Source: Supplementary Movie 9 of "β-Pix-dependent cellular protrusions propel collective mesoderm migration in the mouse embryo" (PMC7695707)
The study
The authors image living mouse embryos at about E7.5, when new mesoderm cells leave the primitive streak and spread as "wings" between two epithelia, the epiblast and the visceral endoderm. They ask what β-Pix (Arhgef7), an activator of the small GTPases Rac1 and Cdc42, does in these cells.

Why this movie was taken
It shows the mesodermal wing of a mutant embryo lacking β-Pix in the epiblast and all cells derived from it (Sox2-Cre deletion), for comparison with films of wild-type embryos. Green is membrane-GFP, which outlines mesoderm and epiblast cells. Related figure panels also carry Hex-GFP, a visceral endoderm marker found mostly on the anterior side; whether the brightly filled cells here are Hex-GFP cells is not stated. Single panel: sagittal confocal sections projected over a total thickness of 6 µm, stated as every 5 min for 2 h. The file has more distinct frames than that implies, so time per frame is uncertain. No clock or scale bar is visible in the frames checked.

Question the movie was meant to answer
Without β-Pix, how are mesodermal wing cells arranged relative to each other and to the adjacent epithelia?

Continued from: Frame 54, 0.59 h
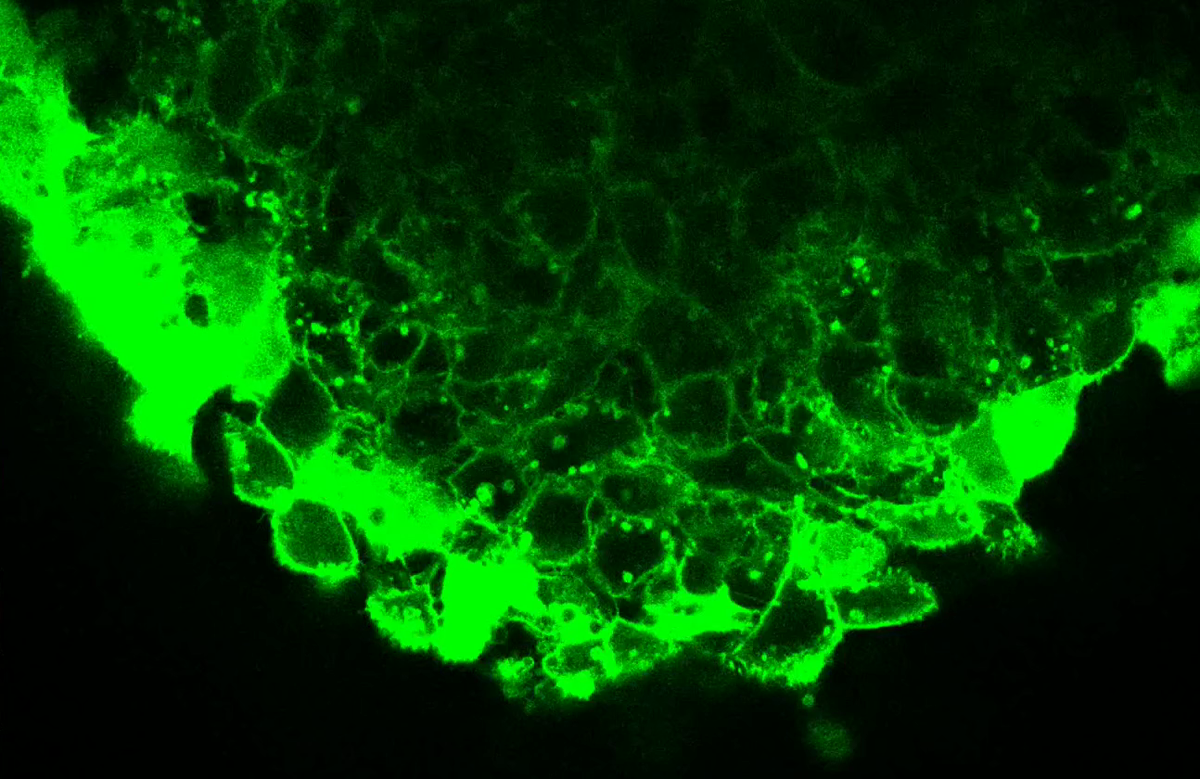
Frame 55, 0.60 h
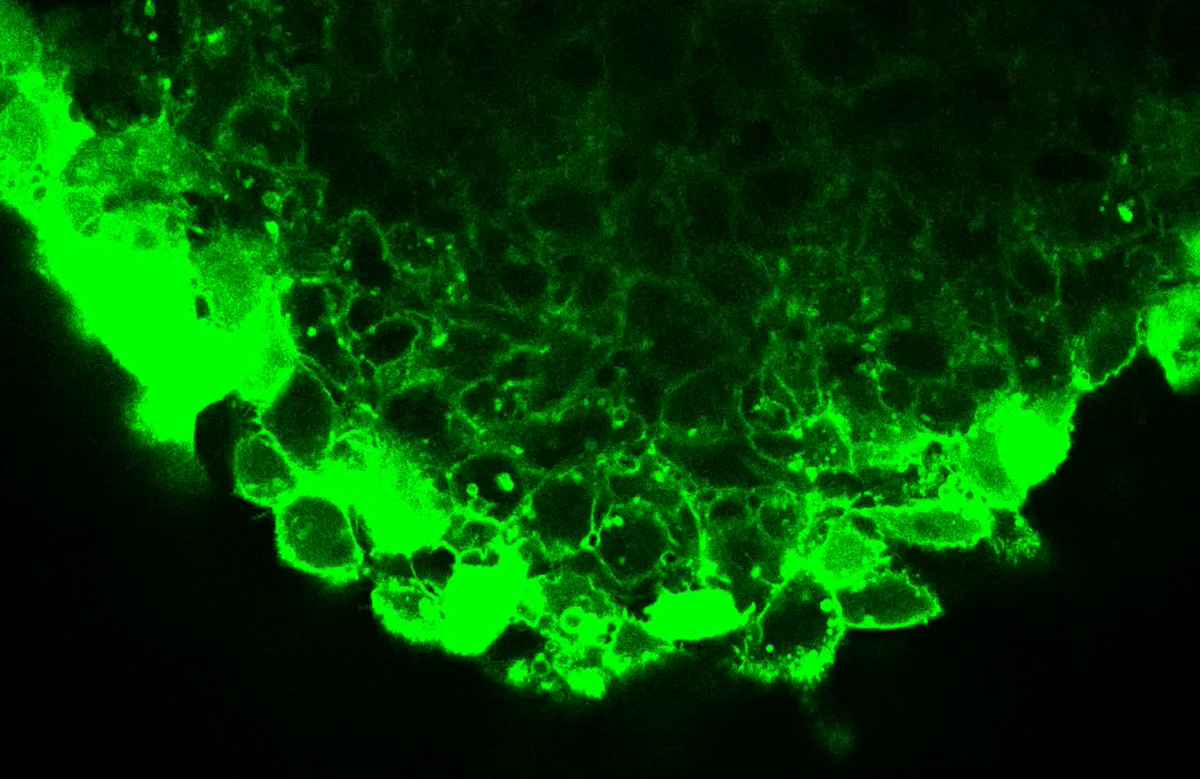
The outer cells keep their order and slip slightly along the wing, by about a tenth of a cell diameter, while the wing and deeper tissue together shift the opposite way, toward the flank with the large filled region. Cells lacking β-Pix also keep reshaping locally. This much change in under a minute of labelled time is almost certainly a full acquisition interval.

The clearest change is near the outer layer, where the flattened filled body becomes a compact oval. Its thin extensions and scalloped inner edge are mostly lost, and a dark space with thin, layered membranes now separates much of it from the round wing cell inward. It has probably contracted and partly released contact, though a different section through it could look similar. The mesoderm-endoderm contact I proposed there is therefore not stable.

Inward, two neighbouring wing cells stay together, but a small membrane-lined pocket appears at their junction, suggesting incomplete sealing. Another cell now has a rounder outline, with vesicles apparently inside it. They could be engulfed debris or processes of an overlapping cell. The deep profiles change too, so focus shift probably contributes.

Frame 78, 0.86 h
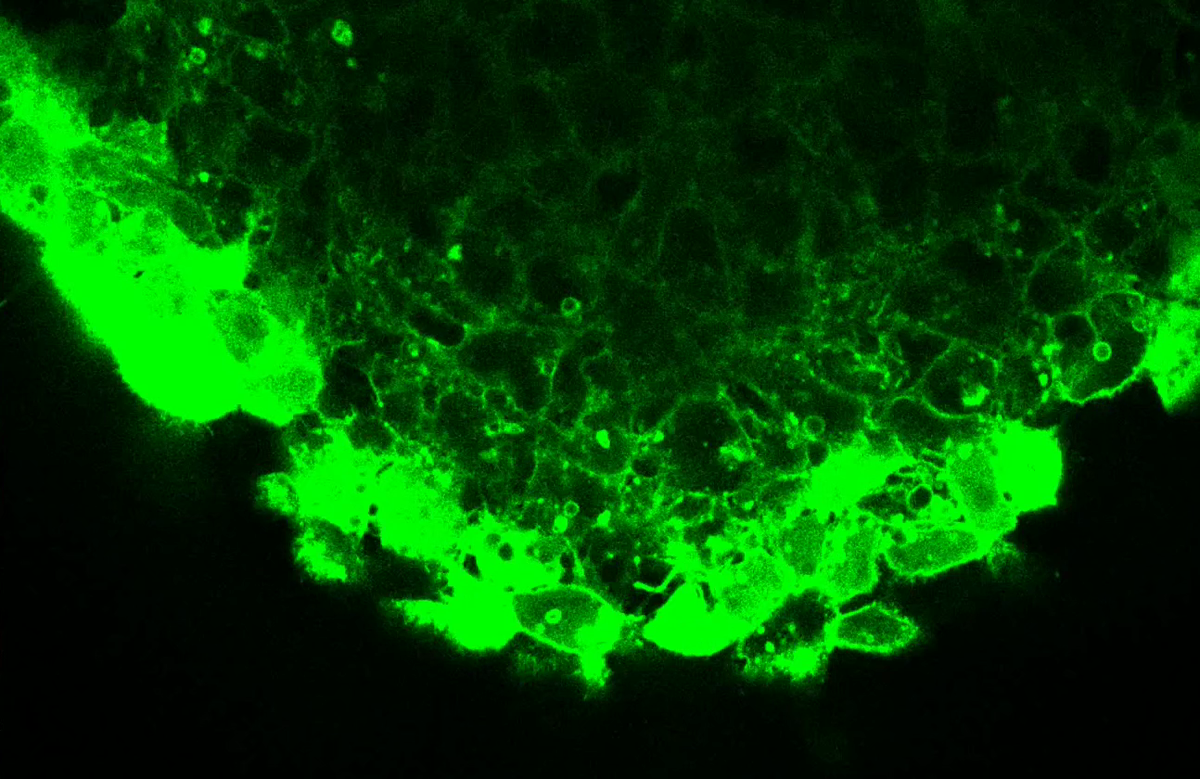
The outer layer stays connected while the wing cells behind it separate or leave this section, so mutant mesoderm looks less like a continuous sheet here. The interval holds three distinct acquisitions. In the first, the round wing cells behind the filled oval body give way to vesicles, fragmented membrane and a dark space. Loosening, shedding or local cell breakdown could do this, but so could a focus shift, since outer cells on one flank turn from clear outlines into fringed patches, as if cut near their surface.

The oval body becomes angular, briefly shows round dark inclusions that resemble vacuoles, then broadens against its neighbour. Its earlier compaction was therefore not lasting, and the vacuoles modestly favour an endoderm identity. Beside it, long curved processes appear in the dark space, and a thicker, branched one is present at the end. If the filled cells are visceral endoderm, they retain β-Pix and these processes say nothing about mutant protrusions. However, a Hex reporter also labels definitive endoderm (PMC5450328), which comes from the epiblast and would lack β-Pix. The wing shows little movement relative to the outer layer.

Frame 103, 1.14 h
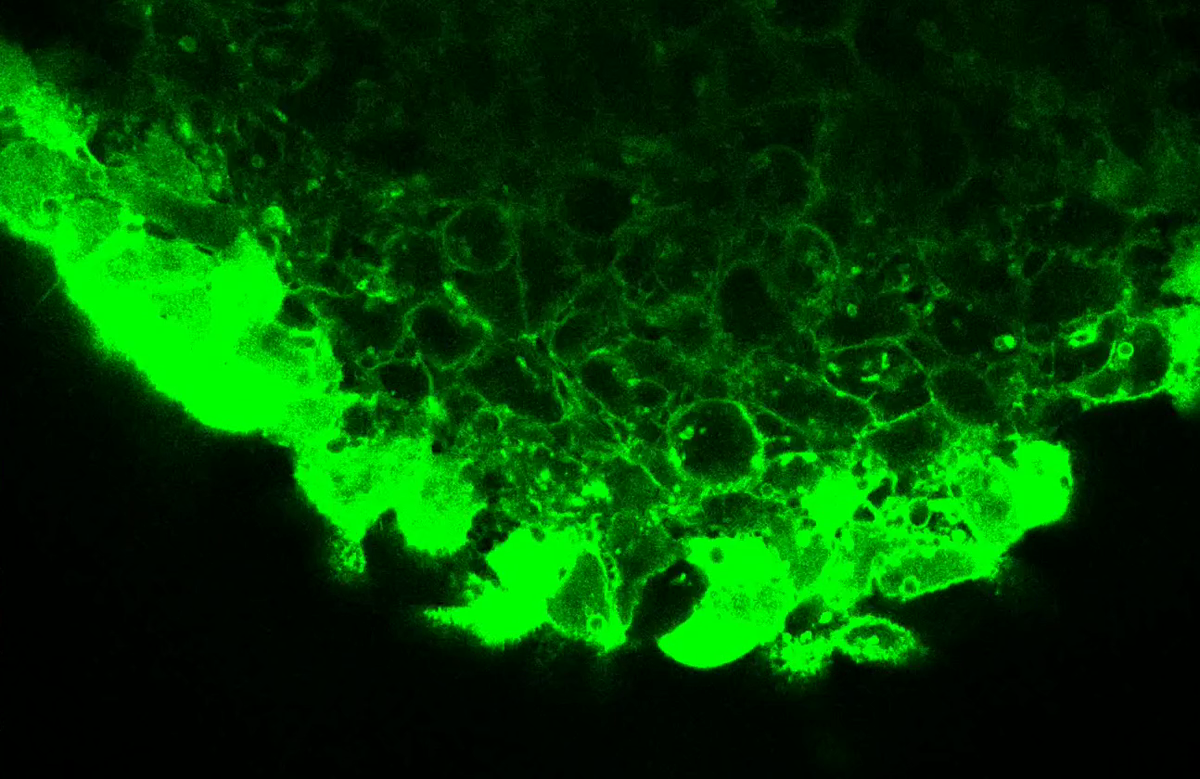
Mutant wing cells are closely packed again behind the outer layer, now as a network of polygonal and narrow, stretched profiles with paired membranes between some of them. Their reappearance over three acquisitions makes the loosening I proposed last time more likely a focus change than real dispersal. One rounded cell keeps a smooth, distinct outline among angular neighbours, so packing and cell shape remain uneven without β-Pix. Wing and outer layer mostly drift together, the outer layer slightly farther, which looks like whole-embryo movement more than wing migration.

The outer layer changes more convincingly. The vesicle-bearing outer cell narrows to a wedge, while the branched processes beside it disappear and a smooth-edged dark compartment opens there, persists and enlarges. The adjoining filled cell curves around it. This could be a fluid pocket formed as contacts opened, or a weakly labelled cell moving into the section. Toward one flank, the notch between two filled groups closes, suggesting they pressed together. A large ring-like vacuole in the cell at the opposite flank appears, rounds up, then is lost, perhaps by collapse or by leaving focus.

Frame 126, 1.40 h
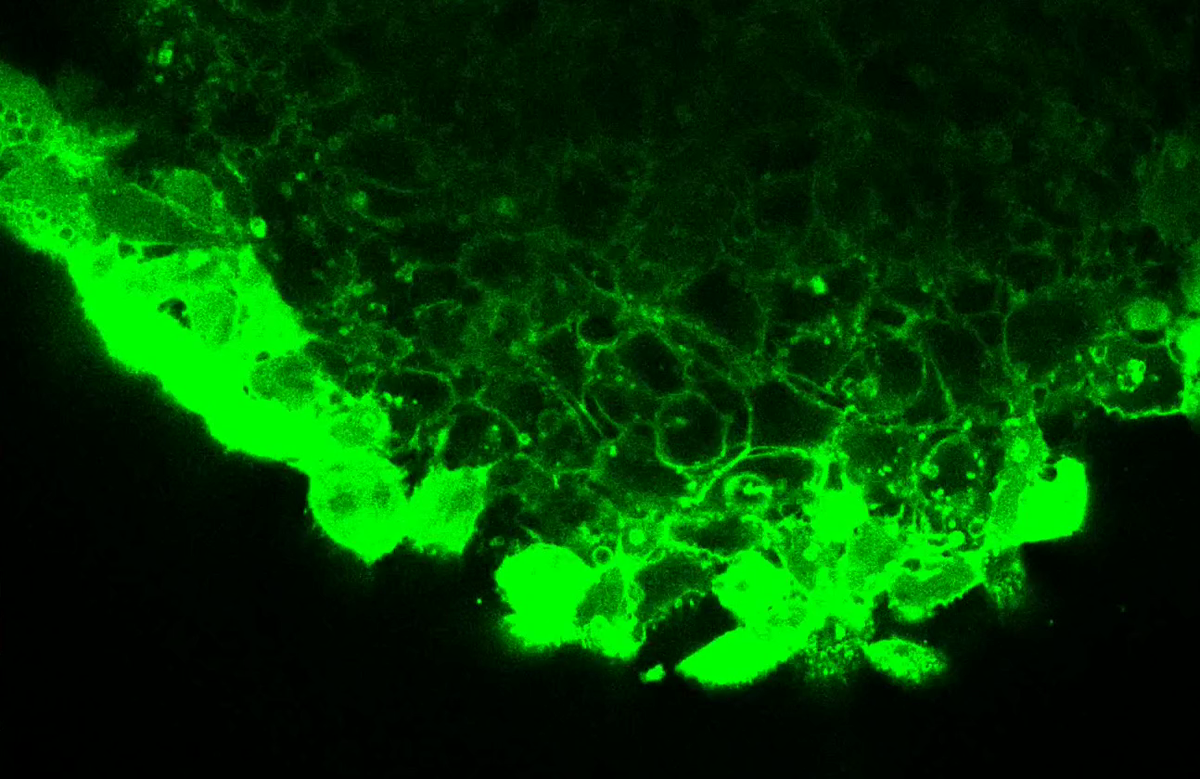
The outer layer slides along the mutant wing while its cells loosen and round. Over three acquisitions, outer cells shift about a fifth of a cell diameter away from the flank with the large filled region, whereas the wing keeps its place along that line. Sliding at the outer face of the wing could do this, and embryo rotation or focus drift may add to it. The smooth-edged dark compartment opens to the exterior in the first acquisition and stays open, so my fluid-pocket reading now looks better than a weakly labelled cell. A dim cell beside it bears short, microvillus-like projections along the cleft, as expected of a free apical surface. Its filled neighbour gradually loses a spiky extension and rounds up, probably by contraction with weaker adhesion. Toward the next filled pair the filled cells draw apart, but a weakly outlined, fringed cell with small vesicles spans the space, so the wing is not bare there.

A thick process from that pair reaches between wing cells, then shortens, so outer and wing cells make transient contact. Inward, narrow profiles with paired membranes persist across all three acquisitions, making local gaps between closely packed cells more convincing. Long curved membranes finally wrap beside the rounded wing cell, perhaps flattened processes of overlapping cells, but focus shift could contribute.

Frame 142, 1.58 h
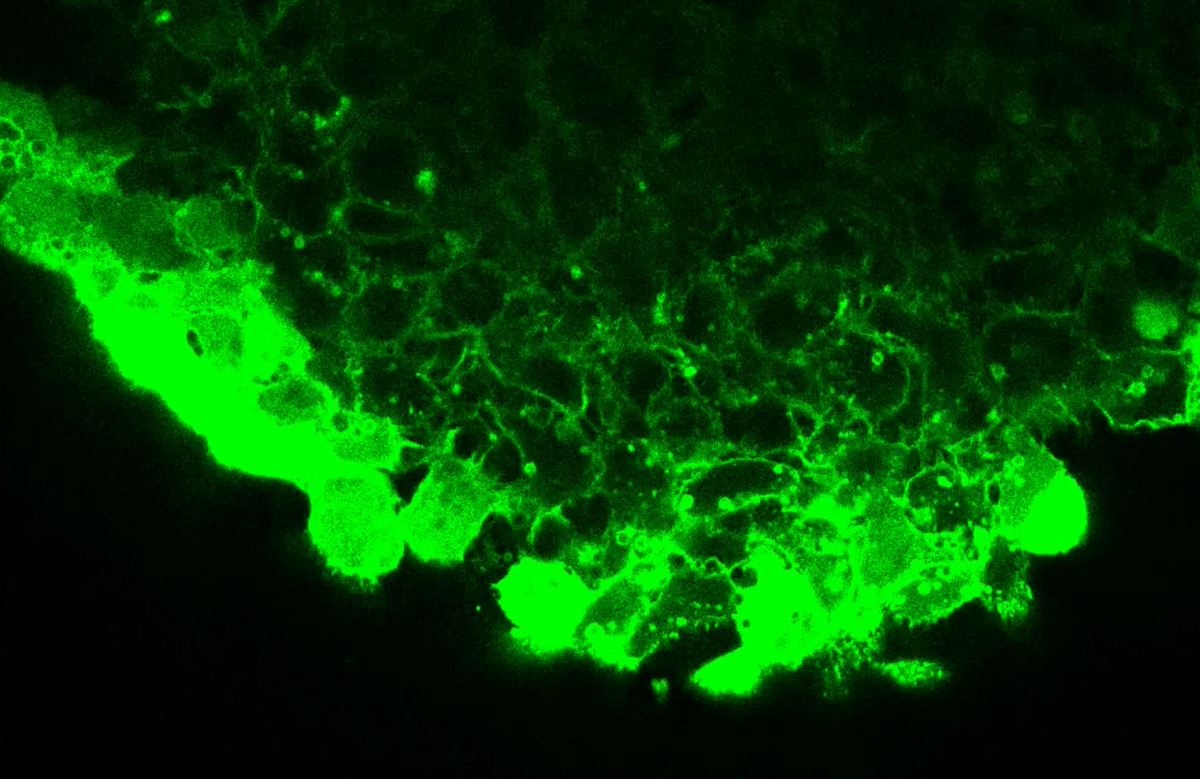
The wing and the deeper tissue shift together toward the flank with the large filled region, and the outer layer slips the other way, by about a fifth of a cell diameter in all over two acquisitions. Because the deeper, probably epiblast, profiles move with the wing, this looks like slippage beneath the outer layer, with embryo or focus movement possibly contributing, rather than migration by wing cells alone. One cell of the rounded filled pair broadens and sends a thin process inward, then shows several short spikes against the wing cells, so outer-wing contact is being renewed rather than steadily lost. A small triangular space opens between the pair's inner edges and persists, while their outer contact holds.

In the gap toward the next filled cells, the weakly outlined cell remains and shows more vesicles in the second acquisition, so the outer layer stays closed there. The open cleft narrows, and its microvillus-like fringe appears partly as dots, suggesting a more tangential cut through that surface.

Inward, the smooth rounded wing cell disappears at the first step, and the narrow paired profiles give way to branching processes meeting at a junction between cells. With the whole deep pattern replaced, focus shift probably contributes, so neighbour exchange remains unproven.

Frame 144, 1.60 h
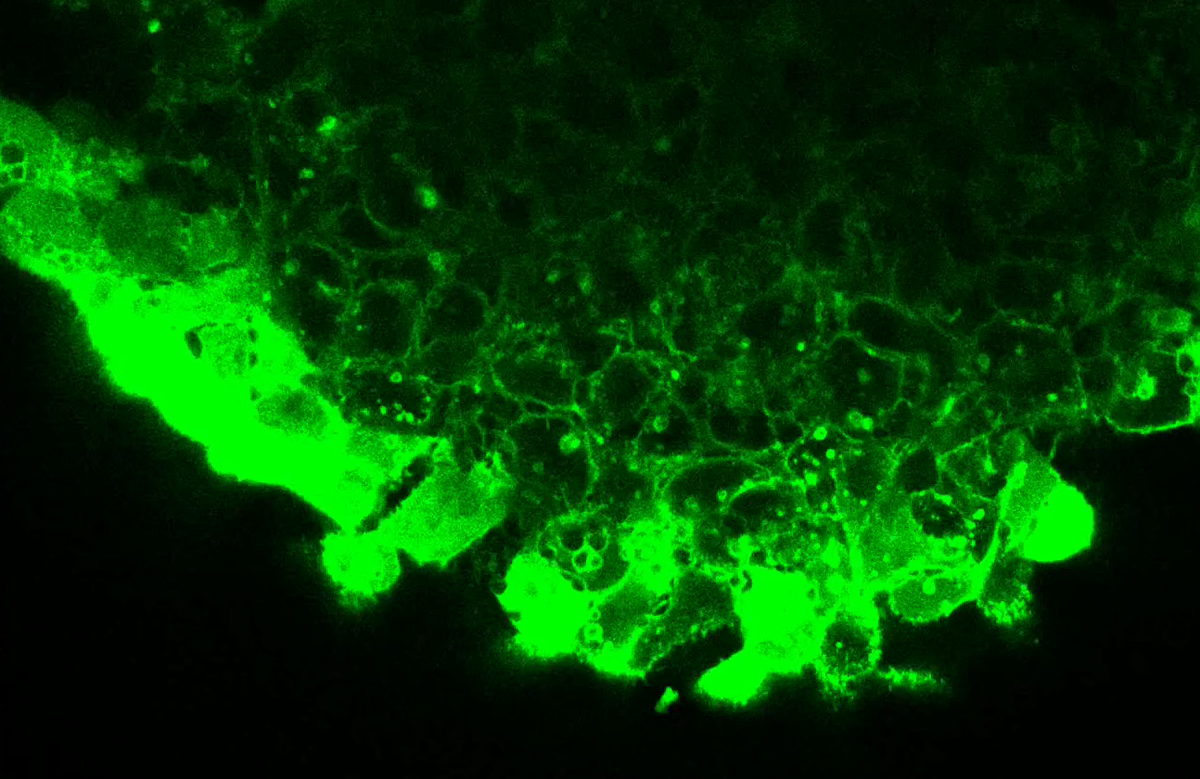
The outer layer rearranges its contacts while the mutant wing stays crowded. Wing and deeper tissue together move slightly toward the flank with the large filled region, about a tenth of a cell diameter relative to the outer cells. This is one step, probably a full acquisition. In the rounded pair, one filled cell shrinks to a small body bulging outward on a narrow neck, as if being squeezed from the layer or cut near its edge. Its partner becomes angular, with a ragged, spiky inner edge against the wing. The triangular space between them is now a slit beside the larger filled region, so that contact is peeling open while the cells stay joined at the slit's outer end.

The weakly outlined, vesicle-bearing cell still spans the next gap, so the wing remains covered there. Beside that gap, a cell with clustered ring-like vacuoles appears, which fits endoderm.

Inward, the branching processes give way to rounded and polygonal wing cells with closer outlines. However, a fringed outer patch also becomes a ring with a dim interior, as expected from a deeper cut through one cell, so focus shift probably explains much of this.

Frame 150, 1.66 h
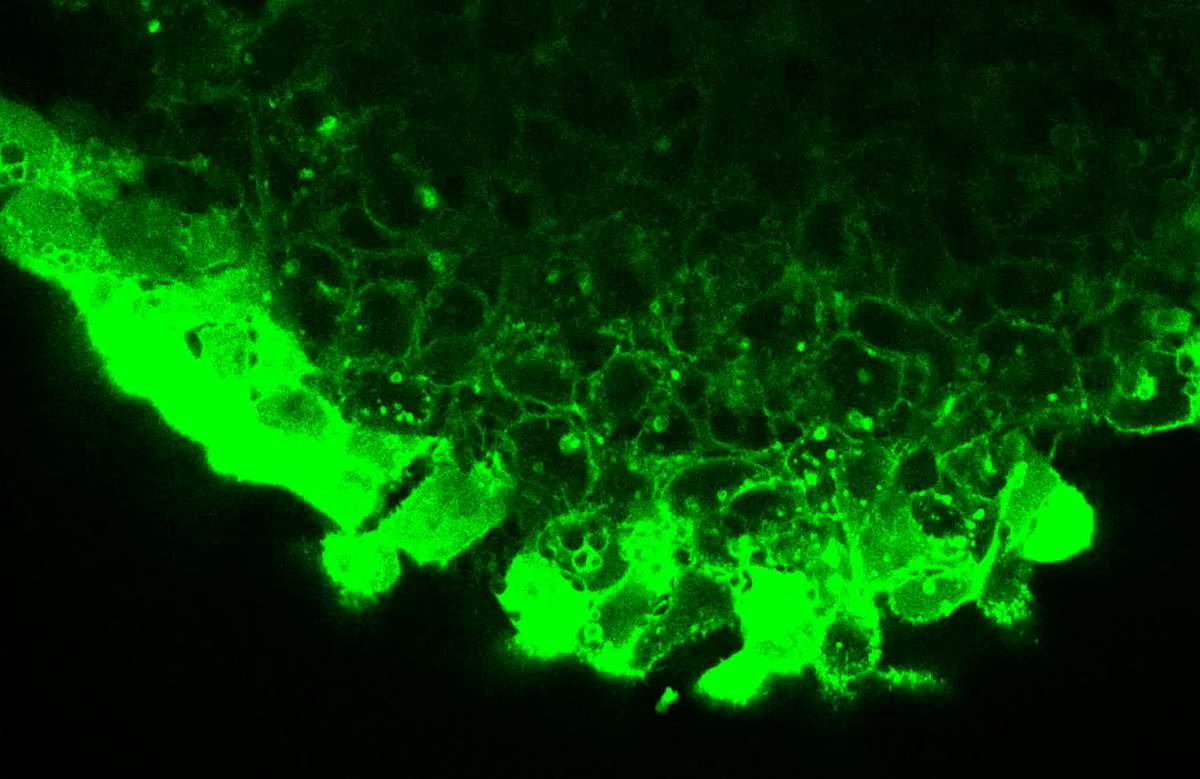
The wing cells did not visibly move or reshape over this interval. Even the finest processes, vesicles and vacuoles keep their places, so this is almost certainly one acquisition held again, and it says nothing about stalling without β-Pix.

The arrangement does show how unevenly wing cells fit together and how they meet the outer layer. Toward the flank beyond the rounded filled cell, one wing cell appears to curve like a cap over a rounded neighbour, with a bright, partly doubled border between them. They are probably overlapping, but crawling over and passive squeezing would look alike. Just outward, the brightly filled layer is interrupted, and a thin process hangs from the wing's edge toward the filled cell, perhaps a tether left as contact opened. Weakly labelled or unlabelled endoderm could still cover the wing there, so I would not call those cells exposed.

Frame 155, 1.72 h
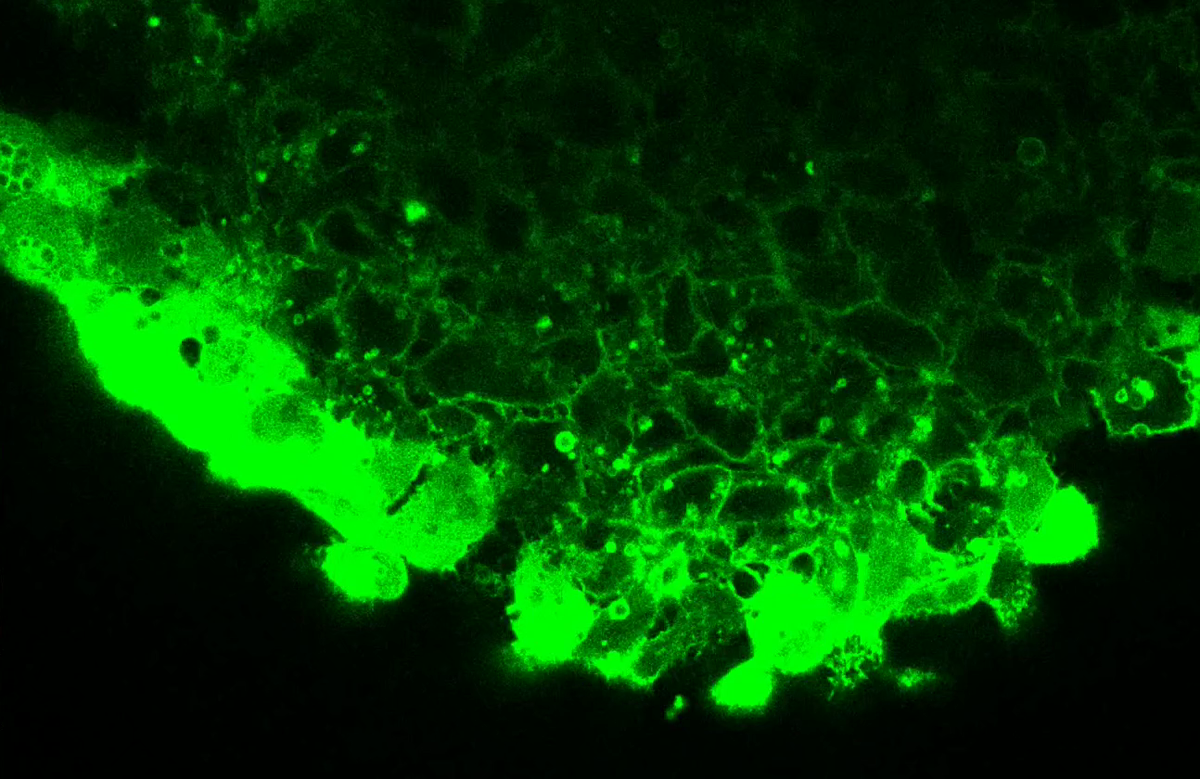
Outer cells restore a contact while the wing and deeper tissue beneath them shift together toward the flank with the large filled region, by nearly a fifth of a cell diameter relative to the outer layer, all in one step that is then held. In the rounded pair, the slit I read as peeling open narrows to a short, enclosed cleft. The larger filled cell broadens against its neighbour, its spiky inner edge now smoother, so that peeling was not progressive. The thin process hanging from the wing edge also disappears, as expected if a tether released or left focus.

Inward, two wing cells lie side by side with a shared curved border. Deeper, a long pair of membranes is bridged at intervals, leaving a row of tiny pockets; this looks like patchy adhesion across a narrow gap, or a row of small vesicles. The central filled cell meets the wing through short processes separated by round pockets, another incomplete contact.

The dim-centred ring cell becomes a lacy fringe, probably microvilli cut near the surface, so focus shift again contributes.

